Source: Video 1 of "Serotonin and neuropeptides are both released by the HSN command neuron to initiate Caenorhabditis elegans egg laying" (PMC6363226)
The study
The authors use mutants, optogenetics and calcium imaging in intact, freely behaving C. elegans to test which signals the HSN motor neurons use to control egg laying. The HSNs are serotonergic and synapse onto vulval muscles.

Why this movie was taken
It compares the response to HSN stimulation with and without serotonin. Two adult hermaphrodites are shown one after the other, each on an agar plate under a stereomicroscope: first "Wild Type" (wild type for tph-1), then "No Serotonin" (tph-1 null, lacking the serotonin-making enzyme). Both carry the same transgene expressing channelrhodopsin (ChR2) in the HSNs, and a lite-1 mutation that removes the worm's own response to blue light. Fluorescent powder on the plates shows when the blue light comes on: about 9 s into the video for the first worm and 29 s for the second. Any laid egg is outlined in green by the authors. The image is otherwise greyscale. No scale bar or clock is given; whether playback is real time is not stated.

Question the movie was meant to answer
What does each worm do before and after the light comes on, and do the two genotypes differ?

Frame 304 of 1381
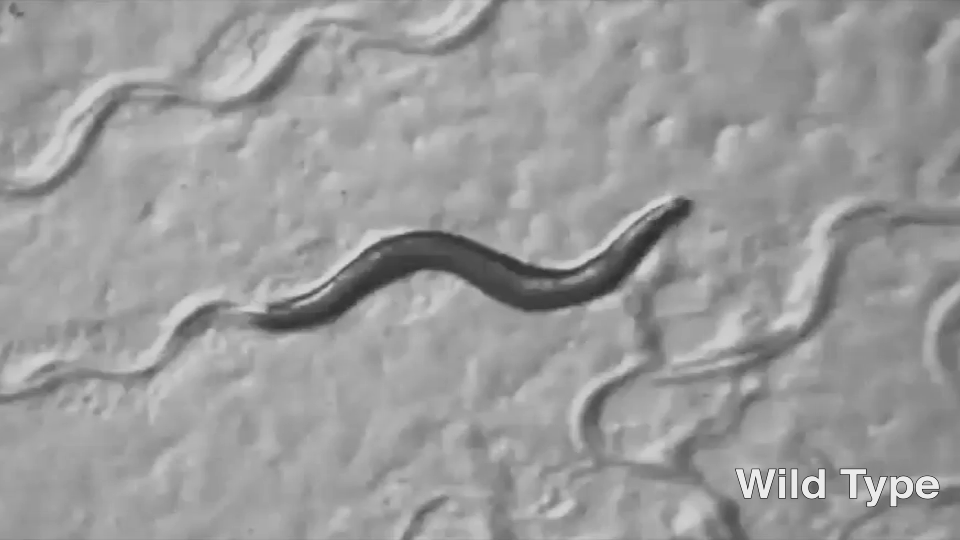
The egg-laying circuit of an adult hermaphrodite sits around the mid-body vulva. The two HSN motor neurons synapse onto the vulval muscles, whose contraction opens the vulva and pushes out eggs stored in the uterus. From other work, egg laying alternates between long quiet periods and short active bouts. HSN serotonin makes the muscles more excitable, while cholinergic VC neurons and uterine stretch also contribute; the HSNs release neuropeptides too. Here ChR2 lets blue light depolarise the HSNs directly, and the lite-1 mutation removes the worm's own light avoidance, so comparing the two genotypes asks whether HSN activation can still drive egg release without serotonin.

This first worm can make serotonin. Its body-wall muscles hold a smooth dorsoventral wave, and the groove in the bacterial lawn leading up to one end matches that wave, so it has been crawling, probably forward with the groove trailing from its tail. No outlined egg is visible, so egg release is not evident at this moment. Neither HSN nor vulval muscle activity can be seen directly, but no powder specks shine on the lawn, so the blue light is probably still off and this is an unstimulated baseline.

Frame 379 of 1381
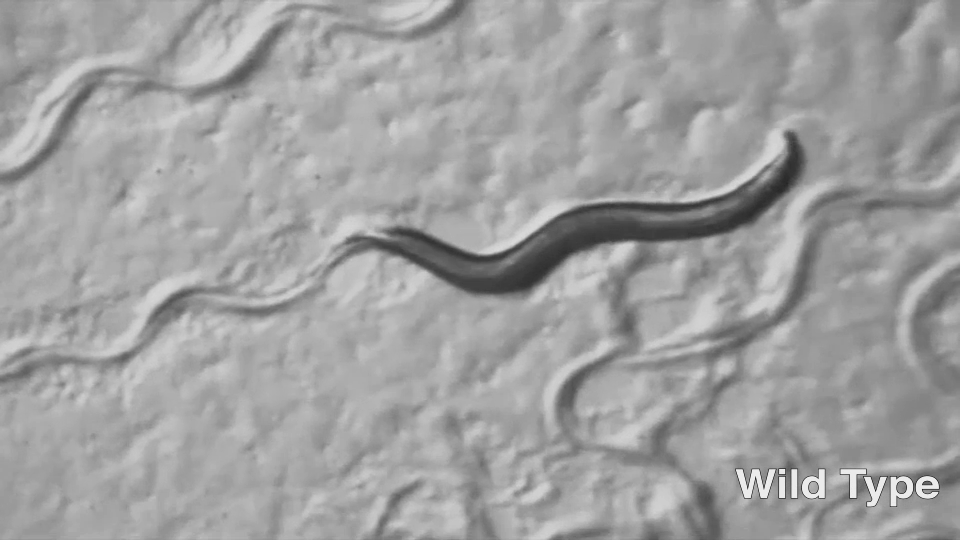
The worm crawls forward, which settles the earlier guess about direction: its tail slides out of the old groove and leaves fresh track behind it. Its body-wall muscles bend the head to one side, then swing it sharply to the other. Each bend stays nearly fixed on the agar while the body slides through it, so the wave travels tailward about as fast as the worm advances. From other work, cholinergic and GABAergic motor neurons produce this pattern by contracting muscle on one side while relaxing the other.

No outlined egg is visible at the mid-body or in the fresh track, and the powder specks stay dark throughout, so the blue light is still off. The worm lays nothing over these 75 frames, roughly 2 s at common video rates, while the HSNs are driven only by their own inputs. That is a useful baseline, but far shorter than the natural quiet periods, so it cannot show how long she would have gone without laying.

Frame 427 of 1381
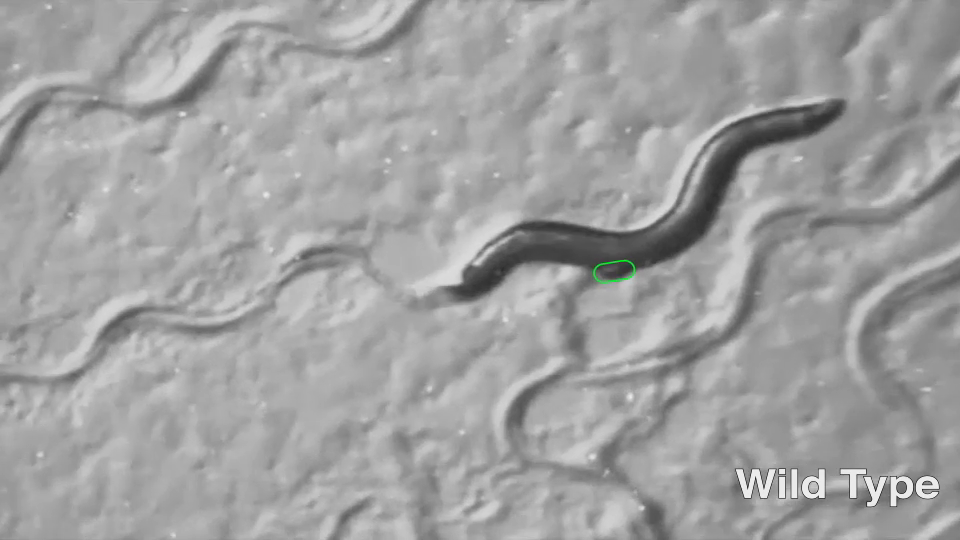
The vulval muscles have contracted strongly enough to open the vulva and push out an egg, very soon after the HSNs were stimulated. Powder specks start to glow between frames 397 and 400, marking blue light onset. A dark bulge protrudes from one edge of the mid-body at frame 424, and the egg is outlined there by 427, so release begins about 25 frames after the light, under a second at common video rates.

ChR2 presumably depolarised the HSNs, which released serotonin and neuropeptides onto vulval muscles, though neither step is visible. The short lag suggests that the uterus already held eggs ready to be laid. One egg could still be a coincidental spontaneous event, and whether serotonin is needed awaits the second worm.

The egg's position identifies that edge as ventral. The worm keeps crawling forward without reversing, as expected without the lite-1 light response.

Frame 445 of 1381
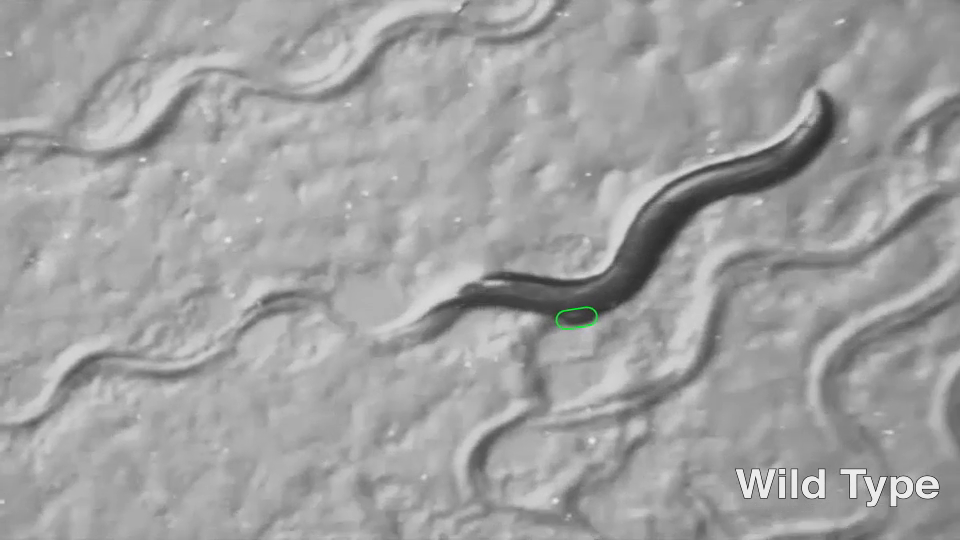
The egg has separated from the mother and lies on the bacterial lawn. It keeps its position against the surface marks while her body slides forward past it, so it now rests beside a more posterior part of the ventral side than when first outlined. The vulva has therefore probably moved ahead of it, although the vulva itself cannot be resolved. No second egg is evident over this short interval of 18 frames, perhaps half a second. If light persists, the HSNs may still be depolarised; from other work, the vulval muscles contract in discrete twitches, and only strong contractions expel eggs (PMC5142809), so a pause need not mean that the drive has ended.

Her body-wall muscles swing the head from a ventral to a dorsal bend, and this new bend joins the wave as she continues forward. Laying this egg has not visibly interrupted crawling, so egg expulsion and locomotion can proceed together here.

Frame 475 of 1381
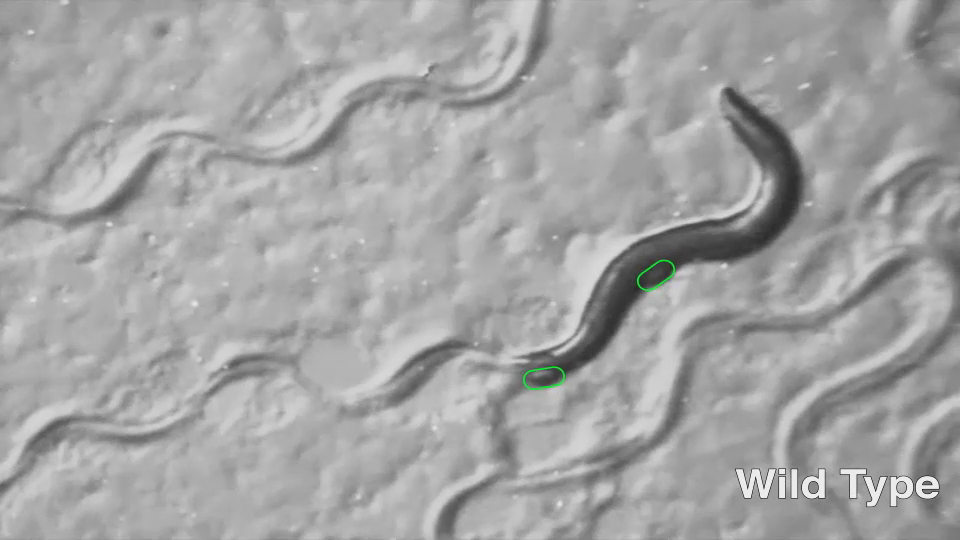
The vulval muscles have opened the vulva again and released a second egg, so the HSN-driven response is now a small bout rather than a single event. The mid-body outline is smooth at frame 460, a dark bulge protrudes from its ventral edge at 465, and the separate egg is outlined by 470. It then turns to lie more nearly along her flank. Expulsion is thus brief compared with the roughly 40 frames since the first egg, perhaps a second. That spacing fits separate strong contractions, probably with uterine eggs moving up to the vulva between them.

Two eggs soon after light onset make coincidence less likely, though a spontaneous bout is not excluded. This worm retains serotonin and other HSN signals, so which one matters is still open.

She keeps crawling forward, her tail now reaching the first egg. Her dorsal head bend deepens, then starts to relax at the tip, so locomotion continues through this release too.

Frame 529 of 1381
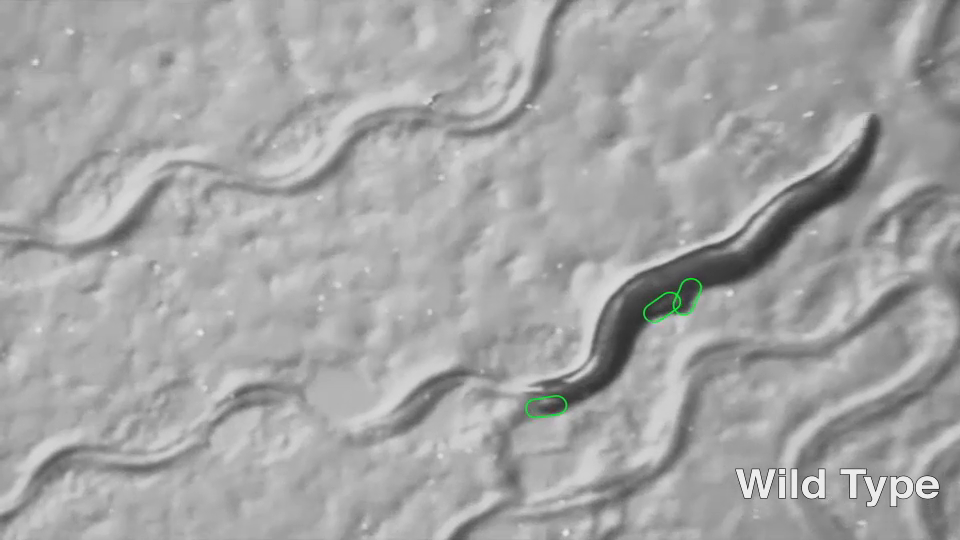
The vulval muscles have expelled a third egg, so one stimulation has now been followed by a sustained bout. No third egg is visible at frame 520, but by 529 one lies just headward of the second, still touching her ventral side and angled steeply out from it. The gap of about 60 frames, against about 40 before, suggests repeated strong contractions. Three eggs within about 130 frames of light onset, roughly 4 s, make a coincidental spontaneous bout less likely, though HSN serotonin and its co-released signals remain unseparated.

Between these two releases she briefly reversed, from about frame 487 to 502: her tail slid back into its old groove past the first egg by about a tenth of a body length, and her head withdrew, exposing disturbed lawn. Her head then swung ventrally and she moved forward on a new heading, so locomotion is no longer uninterrupted. The reversal may be spontaneous or linked to the egg-laying circuit; one event cannot decide. The third egg appeared only after forward crawling resumed.

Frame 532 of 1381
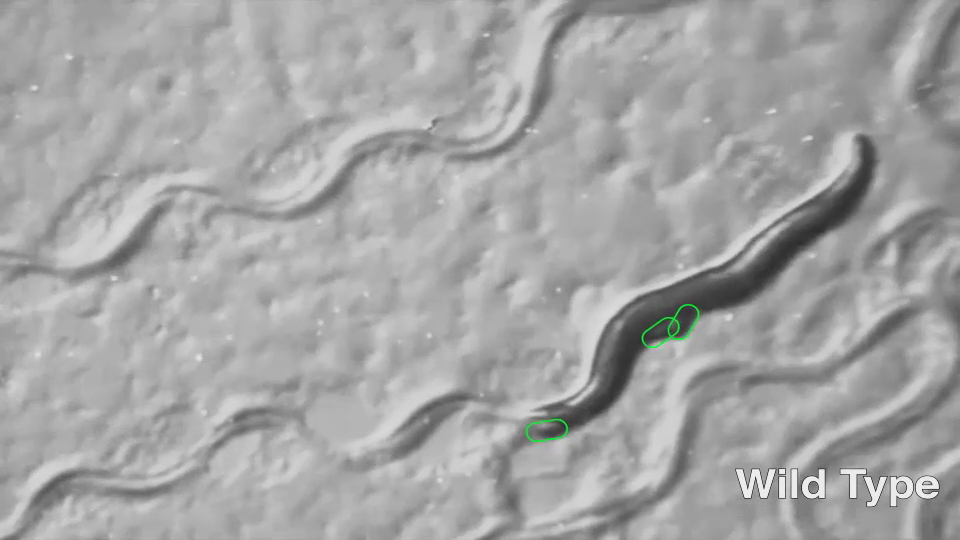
The egg-laying circuit shows no new output over these three frames, roughly a tenth of a second at 30 frames per second. No fourth egg appears. The third egg keeps its steep angle against her ventral side and its place beside the second, so it is probably only just clear of the vulva, or still touching its lips. That is far shorter than the 40 to 60 frames between earlier releases, so the pause does not show that the HSN-driven bout has ended.

The visible change is in the head, where the dorsal muscles probably now shorten as the ventral ones relax: the tip swings from its ventral bend toward the dorsal side. The rest of the body barely advances against the eggs and lawn once the shift of the whole field is discounted. This is the next half-cycle of head bending, too brief to say whether forward crawling will continue.

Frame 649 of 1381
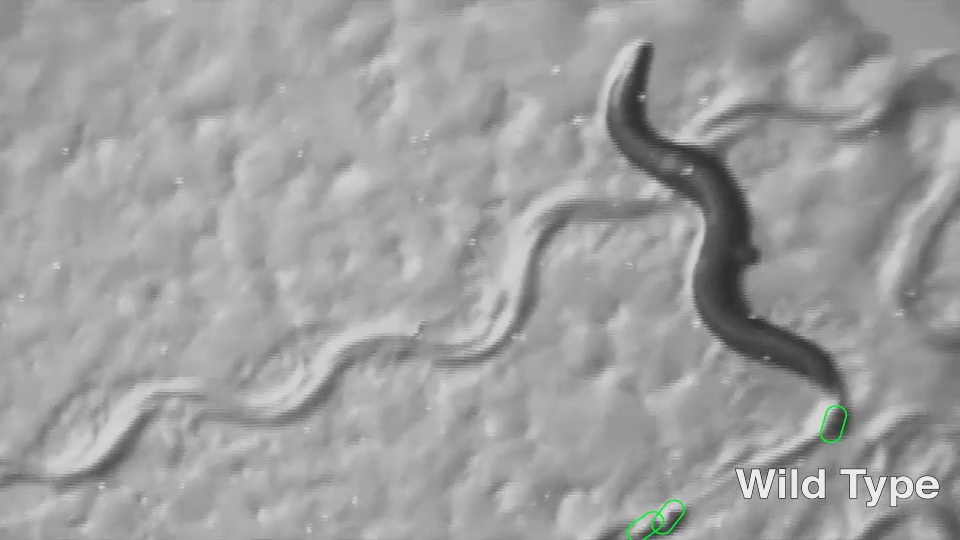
The HSN-driven bout continues: the vulval muscles expel a fourth egg and appear to be opening the vulva for a fifth. A dark bulge protrudes from the ventral mid-body at frames 589 to 592, and the egg is outlined by 595 and left at the tail by 649. A similar bulge, not yet outlined, is now present at mid-body, so I read it as probably an egg emerging.

The fourth egg and the new bulge come about 60 frames apart, nearly the interval between two deep dorsal head bends (571 and 629). Both bulges lie on the convex ventral side of a dorsal bend, where ventral body-wall muscles are probably relaxed. In other work, vulval muscle activity is phased with body bends, and the transients that release eggs start soon after the ventral muscles near the vulva are most relaxed (PMC5142809), so locomotion may help set when HSN-excited muscles succeed. Two events cannot establish that, and the second egg left from a nearly straight or slightly ventrally bent stretch.

She crawls forward steadily, dropping the third egg too. The earlier reversal has not recurred, so repeated egg release does not require backing up.

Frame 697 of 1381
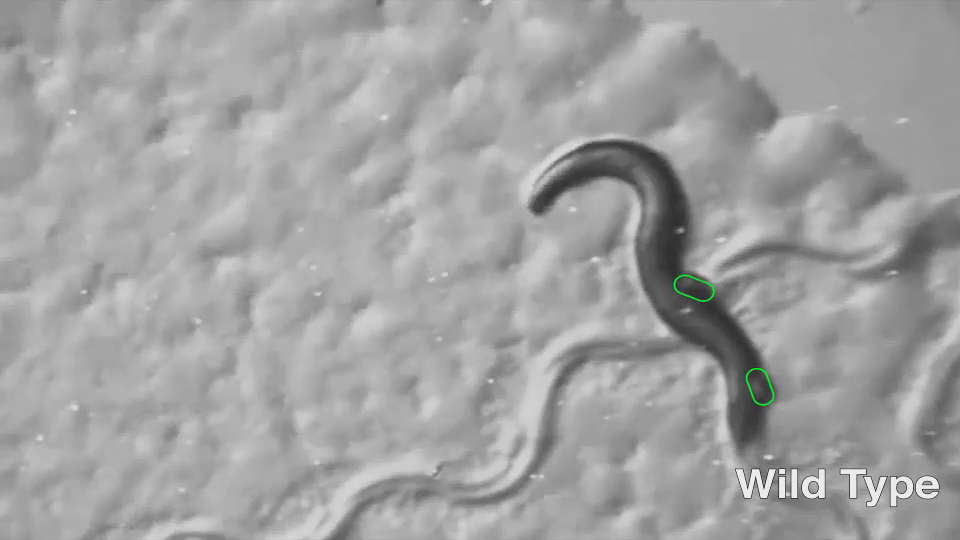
The vulval muscles complete the fifth release and then expel a sixth egg, so the HSN-driven bout shows no sign of fading. The bulge at frame 649 was indeed an emerging egg: it is outlined by 657, then stays on the lawn while the worm slides forward, ending beside her tail. The sixth egg is absent at 681 but lies against her ventral mid-body by 689, about 30 to 40 frames after the fifth. The uterus has therefore kept supplying eggs to the vulva, and the powder specks still shine, consistent with continuing HSN stimulation.

This release weakens my earlier suggestion about bending phase: the sixth egg lies on the concave side of a ventral bend, where ventral body-wall muscles are probably contracted, whereas the fourth and fifth bulges were on the convex side. Strong HSN drive may override any phase preference, or release may tolerate a wide range of body postures.

She keeps crawling forward, her head curling deeply dorsally. Serotonin's contribution remains untested until the second worm.

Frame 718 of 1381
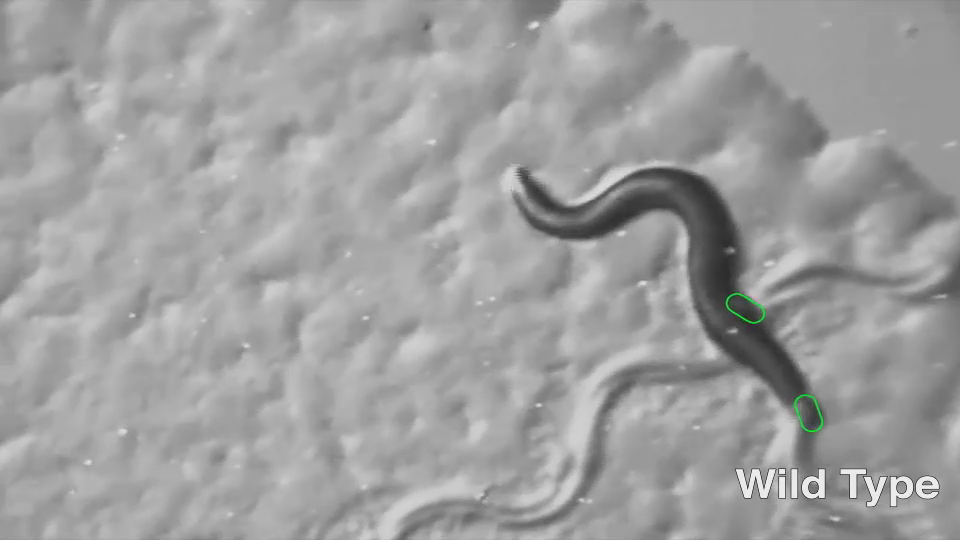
The HSN-driven bout yields no further egg in this interval: the ventral edge headward of the sixth egg stays smooth, with no bulge. Only about 30 frames have passed since that egg appeared, at the short end of the earlier 30 to 60 frame gaps. The vulval muscles may be between strong contractions, or the uterus may be moving the next egg to the vulva; neither can be seen. The pause therefore does not show that HSN drive is fading.

The sixth egg keeps its place on the lawn as she slides forward, so it has probably cleared the vulva despite still touching her flank. The fifth egg, passed by most of her body at the start, now lies beside her tapering tail. Her head unwinds from its deep dorsal curl and turns ventrally, with the dorsal bend persisting just behind it. The ventral head muscles are probably shortening to start the next half-wave, so locomotor rhythm continues between egg releases.

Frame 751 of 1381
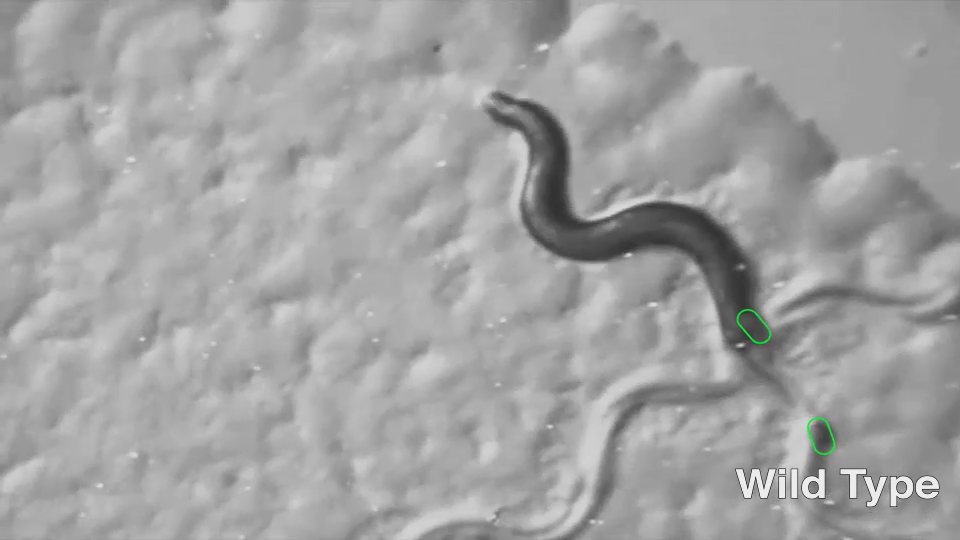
The egg-laying circuit still produces no seventh egg, and the pause now lasts about 60 frames since the sixth appeared, roughly matching the longest earlier gap. The bout may be slowing, perhaps because few eggs remain near the vulva or because the vulval muscles are contracting less effectively, but one gap cannot distinguish these. The powder specks remain bright, so loss of light is not an obvious cause. Mid-body now passes through a dorsal bend with its ventral side convex, as at the fourth and fifth releases, yet no bulge forms. That posture is therefore not sufficient for release.

Her body-wall muscles keep her crawling forward: the dorsal bend stays nearly fixed on the lawn as she slides through it, and her tail clears the fifth egg. The sixth turns more parallel to her flank, probably nudged by the passing body, and now lies beside her narrowing posterior. Her head completes its ventral swing, then starts bending dorsally.

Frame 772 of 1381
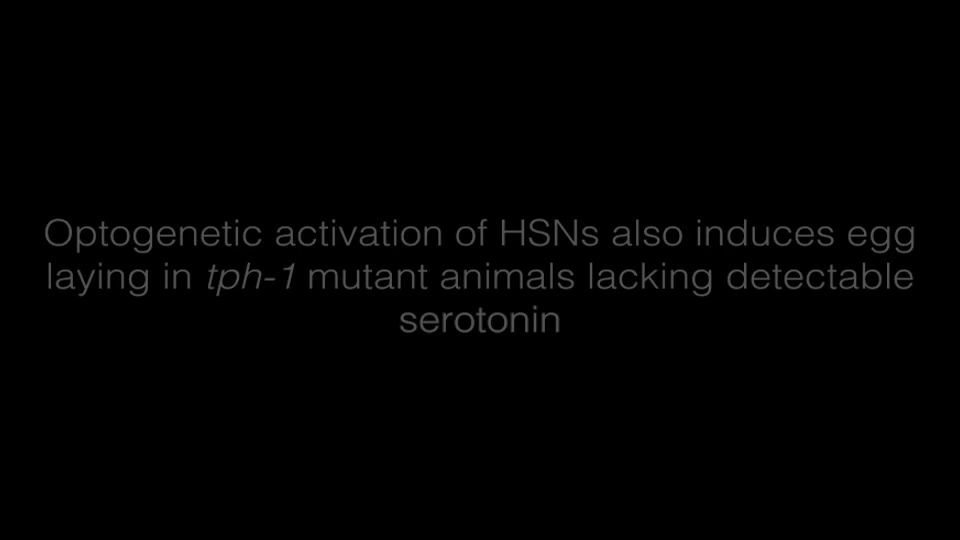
The first worm's recording has ended and no animal is in view, so the egg-laying circuit shows nothing new. She laid six eggs after light onset, with about 260 frames between the first and the sixth (roughly 8 to 9 s at 30 frames per second or slightly above). No seventh had appeared when last seen, and the cut leaves open whether her bout was ending.

The caption says that HSN activation also induces egg laying in tph-1 mutants lacking detectable serotonin. That is the authors' claim, not yet something this movie has shown. If the second worm lays eggs soon after light onset, the HSNs must have another effective output, probably the co-released neuropeptides. If serotonin still contributes, her response might start later or be weaker. One animal per genotype cannot measure such a difference, and strong ChR2 drive could hide a need for serotonin under natural HSN activity. Her behaviour before the light will be the control against spontaneous laying.

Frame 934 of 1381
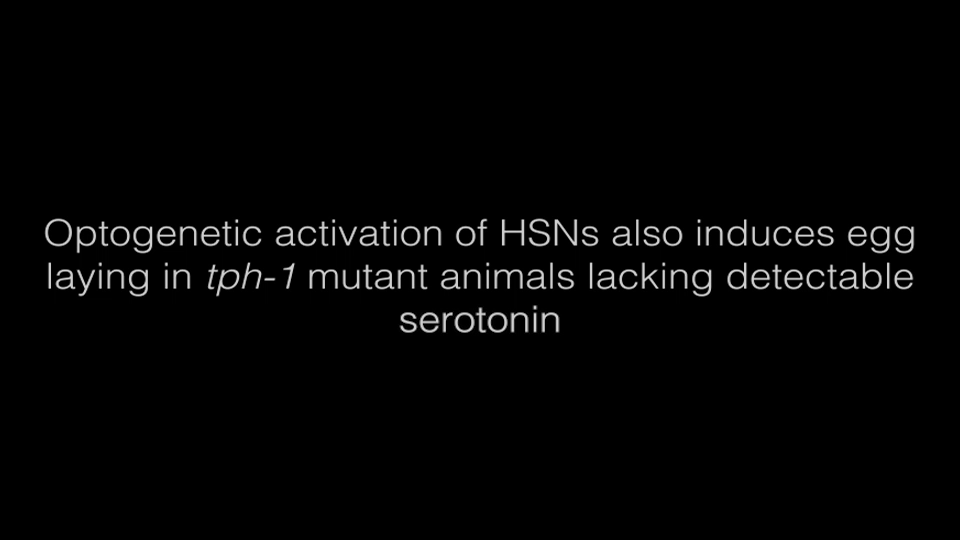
Neither animal is in view, so the egg-laying circuit shows nothing new; the serotonin-deficient worm has yet to appear, and the caption still gives only the authors' claim.

Frame numbers alone cannot say when her HSNs will be driven. The first worm's powder began to glow near frame 400, later than the stated 9 s at 30 frames per second, so the stated times may not be counted from the file's first frame. The powder glow on her own plate is the safer marker, and each worm's delay should be measured from it. Eggs soon after that glow, following an egg-free baseline, would suggest that HSN signals other than serotonin can excite the vulval muscles.

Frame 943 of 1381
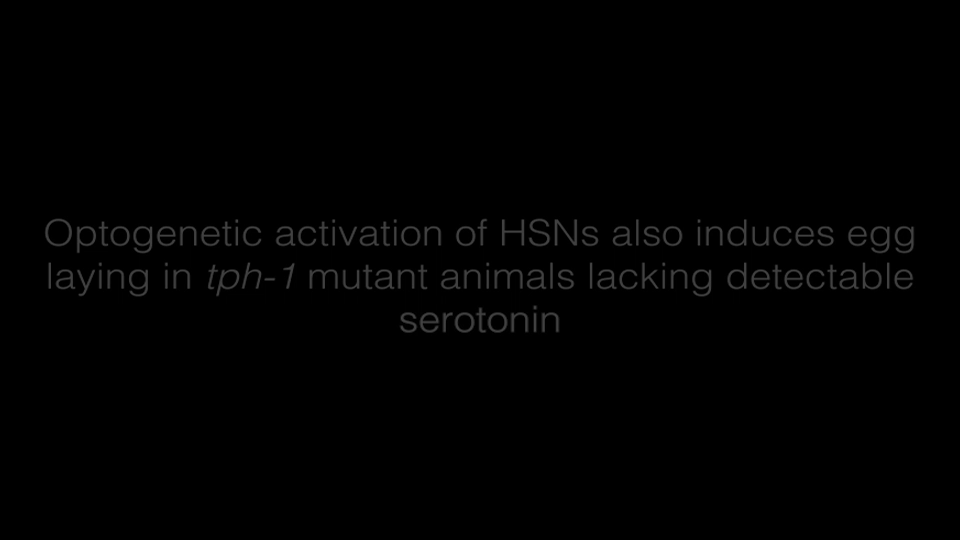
The egg-laying circuit shows nothing new here: the caption only fades and neither animal is in view, so the tph-1 mutant's behaviour before stimulation is still unseen.

Her unstimulated baseline could be short, as the first worm's was at about 95 frames. That matters for the comparison, because a brief egg-free baseline is weak evidence against spontaneous laying in an animal whose natural quiet periods last many minutes.

